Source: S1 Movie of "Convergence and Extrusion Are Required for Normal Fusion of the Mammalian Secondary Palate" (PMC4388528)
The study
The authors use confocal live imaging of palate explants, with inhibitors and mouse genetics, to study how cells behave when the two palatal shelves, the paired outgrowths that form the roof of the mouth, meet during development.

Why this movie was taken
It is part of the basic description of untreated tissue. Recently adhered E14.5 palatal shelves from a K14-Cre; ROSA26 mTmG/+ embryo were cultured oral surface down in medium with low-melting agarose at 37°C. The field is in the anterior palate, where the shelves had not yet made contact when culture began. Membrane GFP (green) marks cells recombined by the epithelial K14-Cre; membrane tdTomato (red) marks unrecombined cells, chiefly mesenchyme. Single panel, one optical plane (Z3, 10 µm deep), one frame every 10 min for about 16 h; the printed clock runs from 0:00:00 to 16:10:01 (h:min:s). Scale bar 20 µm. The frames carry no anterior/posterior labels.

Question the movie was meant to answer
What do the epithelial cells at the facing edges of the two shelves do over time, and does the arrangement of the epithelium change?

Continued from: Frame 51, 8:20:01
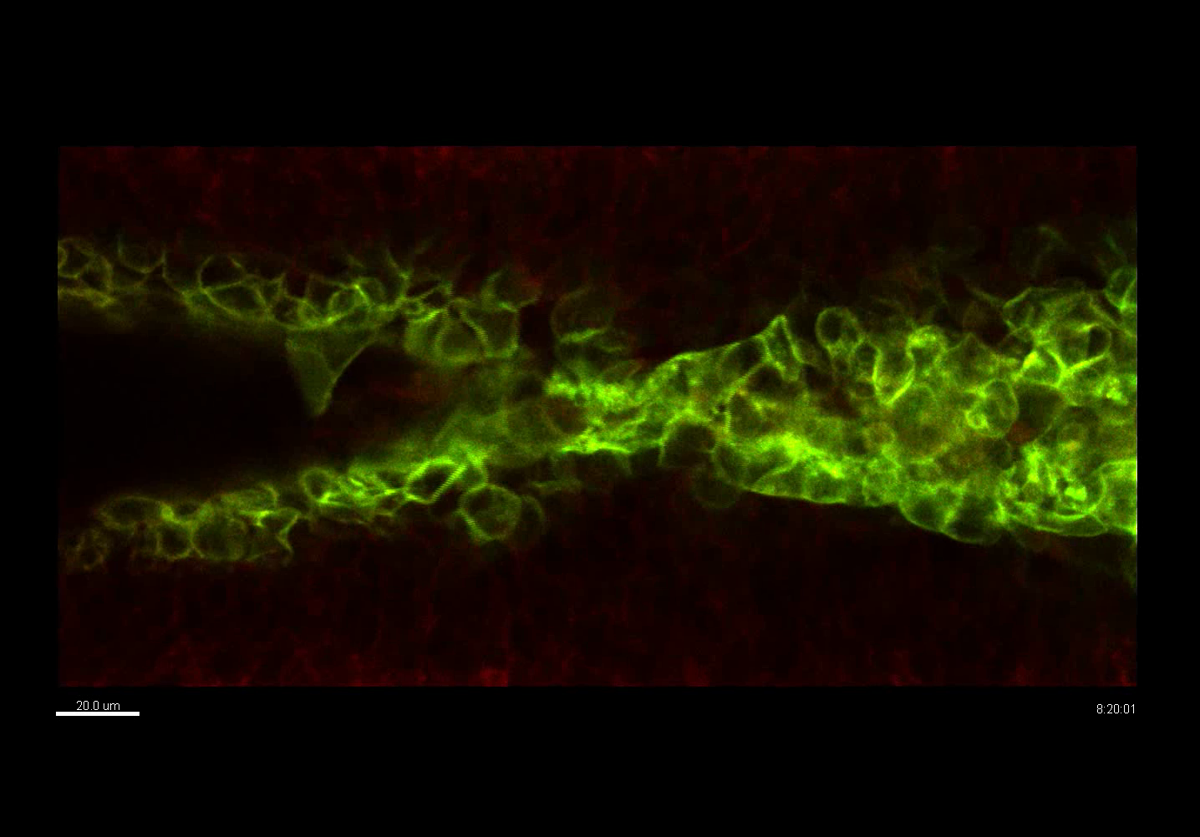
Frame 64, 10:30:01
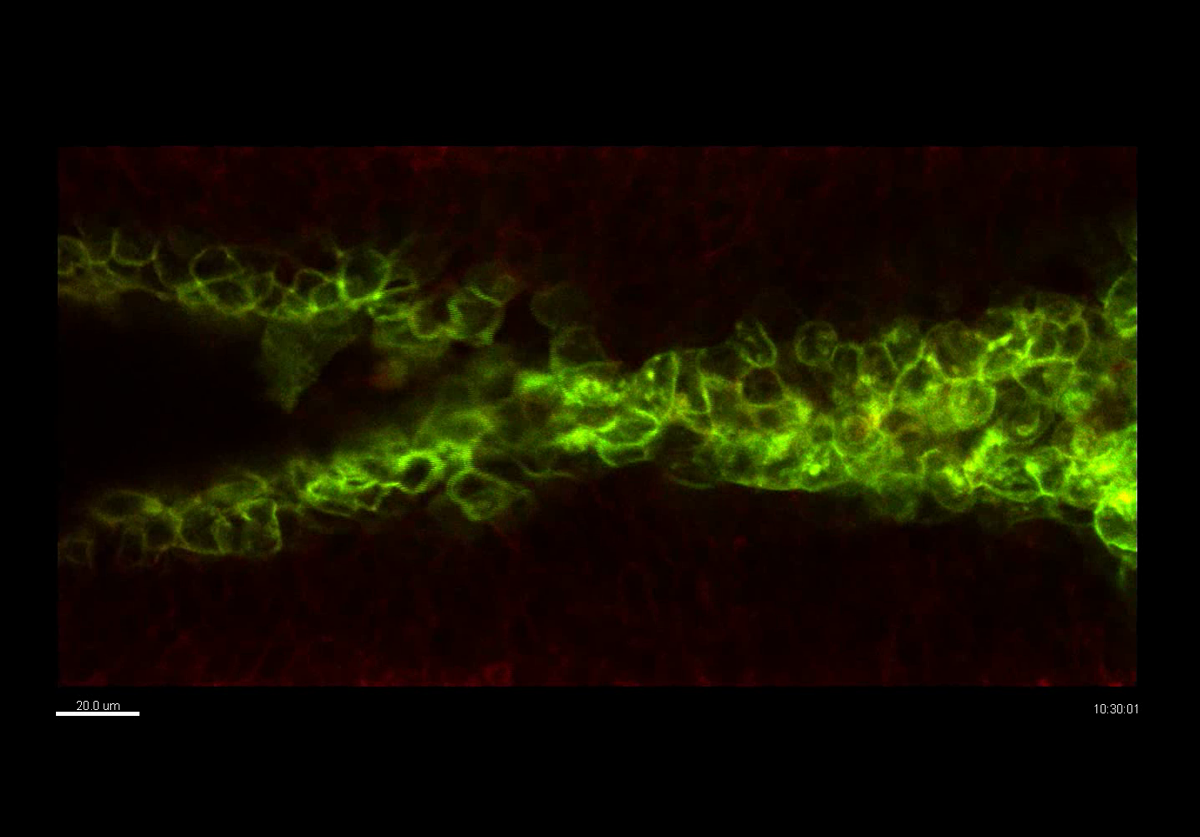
The epithelial mass at the closed end keeps narrowing, by about 4 to 9 µm, while its interior repacks. One flank stays a crowded row of outlined cells. On the other, the outer curved membrane and rounded cells fade after about 9:20, so inward packing and exit from this plane probably both contribute.

Inside, the tdTomato-rich body is gone by about 9:00. From 9:20 to 10:10, GFP-outlined cells crowd into much of the dark space beside it, so the loosening suggested earlier was local and temporary. The neighbouring cell loses its bright ring but remains, which argues against that cell having died. New puncta carrying both labels gather elsewhere in the mass, possibly debris or internalised membrane.

At the neck, cells become more clearly outlined and the dark gap beside them shrinks, consistent with tighter packing. The neck and triangular protrusion both shift about 4 to 5 µm toward the open cleft. The mesenchyme of the adjoining shelf moves with the neck, while mesenchyme along the open cleft and on the opposite shelf moves much less, so this is probably tissue being displaced rather than drift of the whole explant. The cleft near the neck meanwhile narrows from about 36 to 29 µm, so the two edges are slowly drawing together there, while the outer cleft stays wide.

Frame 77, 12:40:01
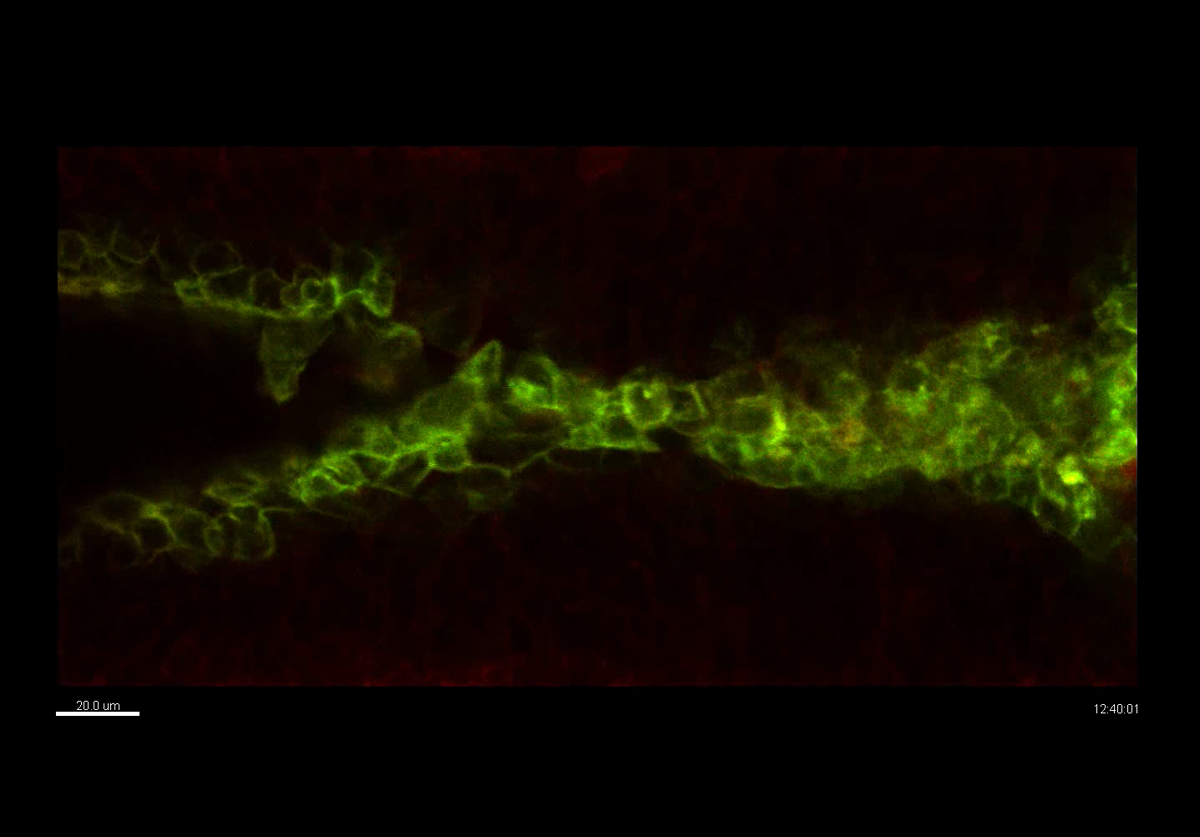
The epithelium at the neck is rearranging into a cord about one to two cells wide, while the wider closed end loses organisation in this plane. The neck thins from about 23 to 17 µm, and to about 10 µm at its narrowest. From about 11:40 a rounded cell sits in line with flattened neighbours, and below this row a wedge-shaped cell pushes toward it. The authors' companion close-up (S3 Movie) covers this same neck, and their hand-drawn outlines show that cell starting to rise at about 11:20 and reaching between two row cells by 12:20. This is cell intercalation, which shortens the tissue across the midline by putting more cells into one row. Bordering cells also dim, so exit from the plane or loss contributes.

On one shelf, cells between its edge and the neck fade, leaving a pointed GFP-positive cell aimed at that shelf by 12:20. This suggests an attachment being stretched or lost here, though it may continue at another depth. Along the other shelf, long, straight membranes bound dark gaps, consistent with stretching.

At the closed end, the crowded outlined flank turns hazy from about 11:10 and a dim area opens inside. Junction remodelling, degeneration or a depth shift could explain this; general dimming favours some optical contribution. Near the neck the cleft narrows to about 21 µm; its outer part stays wide.

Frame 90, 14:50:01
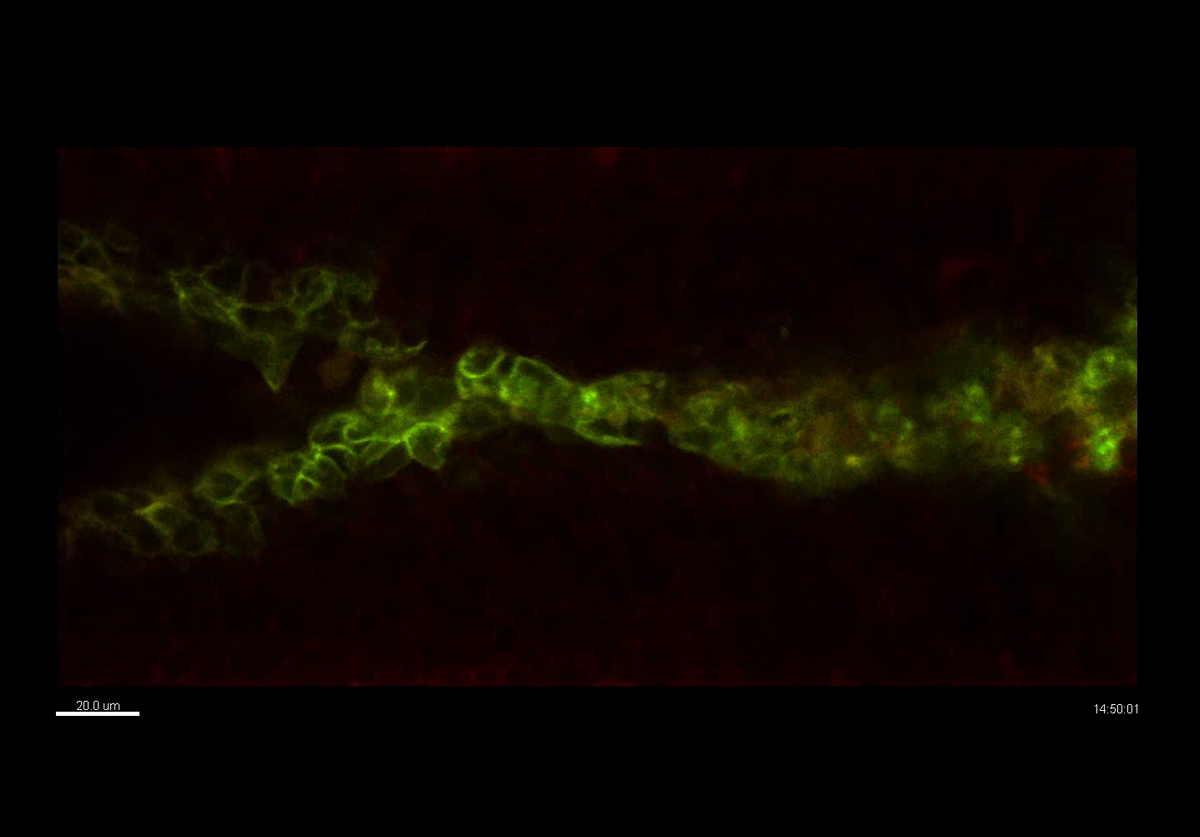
The epithelium narrows again at the closed end, from about 40 µm to about 30 µm, while cells at the neck repack and the cleft begins to fill at its apex. At the closed end, a GFP-outlined cell with a bright inclusion stands clear at 13:20, then blurs away with its flank by about 14:10. Ragged clumps and dark gaps remain. The closed end now fades faster than the neck, so general dimming alone does not explain this; epithelial loss or movement out of the plane could. tdTomato-positive patches appear beside the vacated flank from about 13:40, possibly mesenchyme or unrecombined cells, but they do not show a mesenchymal bridge.

At the neck, the wedging cell stands within the row by about 13:20 in the authors' tracing, completing its insertion. The pointed cell is replaced by a rounded, outlined one by 13:40, as if its attachment released and it joined the cord. The long membranes opposite fade, leaving a compact file.

At the apex, a bright GFP-positive cell appears in the cleft at 14:10 and seems to touch the epithelia of both shelves at 14:20. It then settles with the cord's side, leaving 3 to 6 µm to thin cells extending from the other shelf. This contact is brief, but it suggests local zippering. The outer cleft stays wide.

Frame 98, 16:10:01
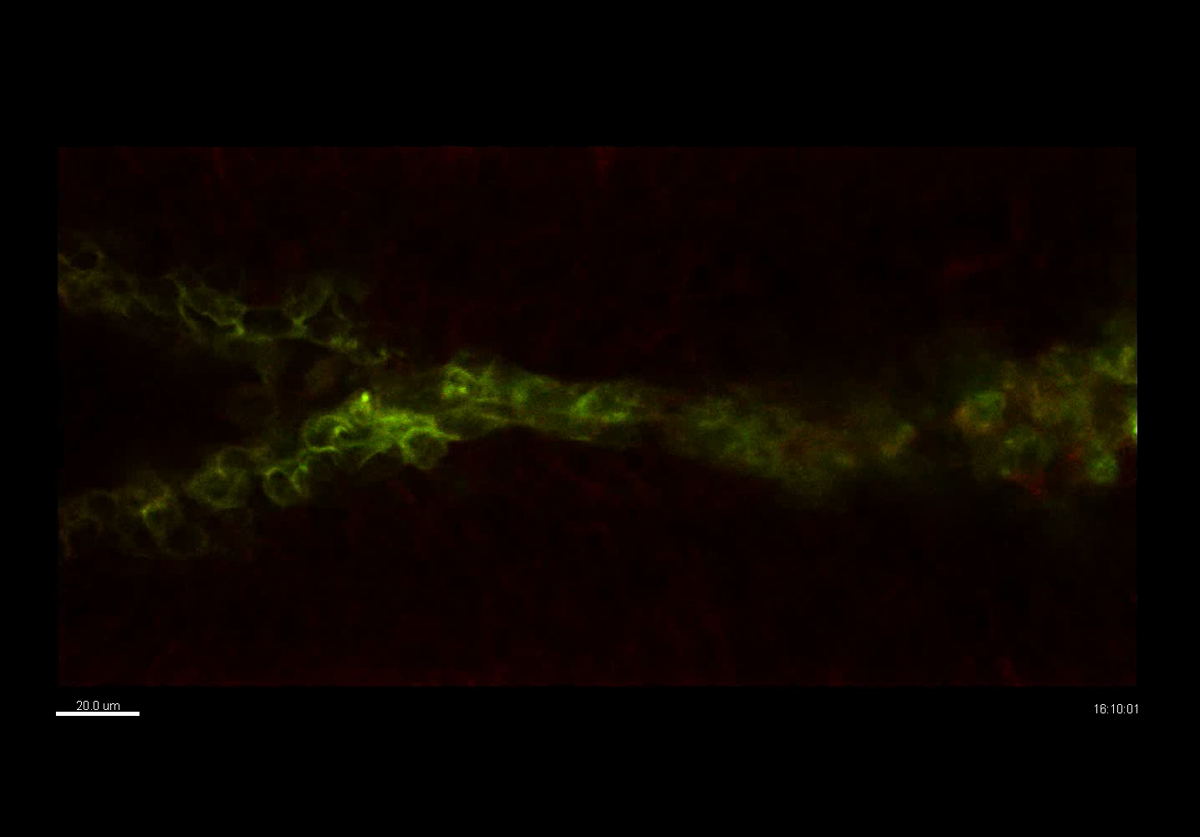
The epithelium is still being thinned and rearranged, and the seam now appears to break near the closed end. There, the midline mass fades and a dark gap separates it from the far cluster, only 2 to 3 µm wide at 15:50 but about 9 µm wide at 16:00 and 16:10. This could be an early break, through migration or loss of cells. The closed end has faded more than the neck, so bleaching alone does not explain it, but opening this quickly could also reflect a small depth shift, and continuity at other depths remains possible. tdTomato-positive mesenchyme is not seen crossing it. A second weak point, dimmer than the tissue on either side but not empty, develops where the neck meets the closed end.

At the neck, the rounded cell that joined the cord loses its outline between 15:00 and 15:20, leaving bright puncta that later dim. Junction remodelling, death, extrusion or exit from the plane could explain this. Its neighbours form a smoother, slightly narrower cord.

At the cleft apex, the thin cells fade and pull back by several micrometres, so the contact made there is not held in this plane. Further out, however, the cleft narrows from about 37 to 30 µm. Over 16 hours, the joined epithelium has gone from a broad, irregular mass to a narrower cord, consistent with convergence plus cell removal, while the outer cleft stays open.

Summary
The palate closes when the epithelia of the two shelves adhere, rearrange into a midline seam and are then removed so that mesenchyme can become continuous. Here, epithelial cells cross the cleft before the shelf mesenchyme draws together: chains, pointed cells and a mid-gap cluster span it at 0:00–1:10, the open cleft narrows from about 47 to 35–40 µm by 1:50, and by 2:50 the cells form a multicellular bridge. The joined mass narrows across the midline from the first hours, fastest between about 4:20 and 6:10. In the middle of the closed end its width falls from about 75 µm at 2:50 to 53 µm at 6:10, 39 µm at 10:30 and 24 µm at 14:50. The neck thins from about 23 to 17 µm between 10:30 and 12:40 and to 12–16 µm by the end, with cells falling into file. The outer cleft widens again to nearly 50 µm by 6:10 as one shelf draws back, while the cleft near the neck closes progressively. At 16:00 a gap of about 9 µm appears in the seam at the closed end. Mesenchyme is not seen crossing.

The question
Largely answered for the arrangement. Epithelial cells at the facing edges protrude, make and remodel contacts, pack together and converge, turning a broad, irregular, multilayered epithelium into a narrow cord. The rearrangement is clear when 1:50, 6:10, 10:30 and 16:10 are compared; early protrusion and bridging show best at 0:00–2:50. Intercalation is one cause: in the authors' traced close-up of this same neck (S3 Movie), a cell below the row wedges between two row cells between about 11:20 and 13:20. In the ROCK-inhibited explant of the same study, imaged at the oral surface, the two epithelia stay apart for 17 h, which fits a need for contractility. How much is lost by death, extrusion or exit from the plane is not resolved. The late gap is only suggestive of breakage, given its sudden opening and one optical plane. In sagittal slices, other work saw small breaks that enlarge as seam cells rearrange [PMC9188751].

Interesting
1. A triangular protrusion, sharp from about 1:10, still stands at 14:50 without a partner, while joined tissue compacts. Contact may be needed to start convergence. Low to moderate confidence, because position along the shelf could also explain it. Test by placing shelves at set distances and imaging F-actin and myosin.

2. A body carrying both labels breaks up within the bridge from about 1:50 and is nearly gone by 6:10, fading more than the surrounding tdTomato. It could be a dying cell, perhaps periderm, engulfed by epithelial neighbours. Low to moderate confidence. Test with a live caspase reporter, a periderm label and a phagosome marker in full z-stacks.

3. The apparent break forms in the formerly wider closed end, with a weaker thinning where it meets the neck, while the narrow cord stays continuous. Time since contact, more than seam width, may set where it breaks. Low confidence, because depth could mimic a gap, although bleaching alone does not explain why this end fades more than the neck. Test with z-stacks, a brighter mesenchymal reporter and basement-membrane staining of the same explants.

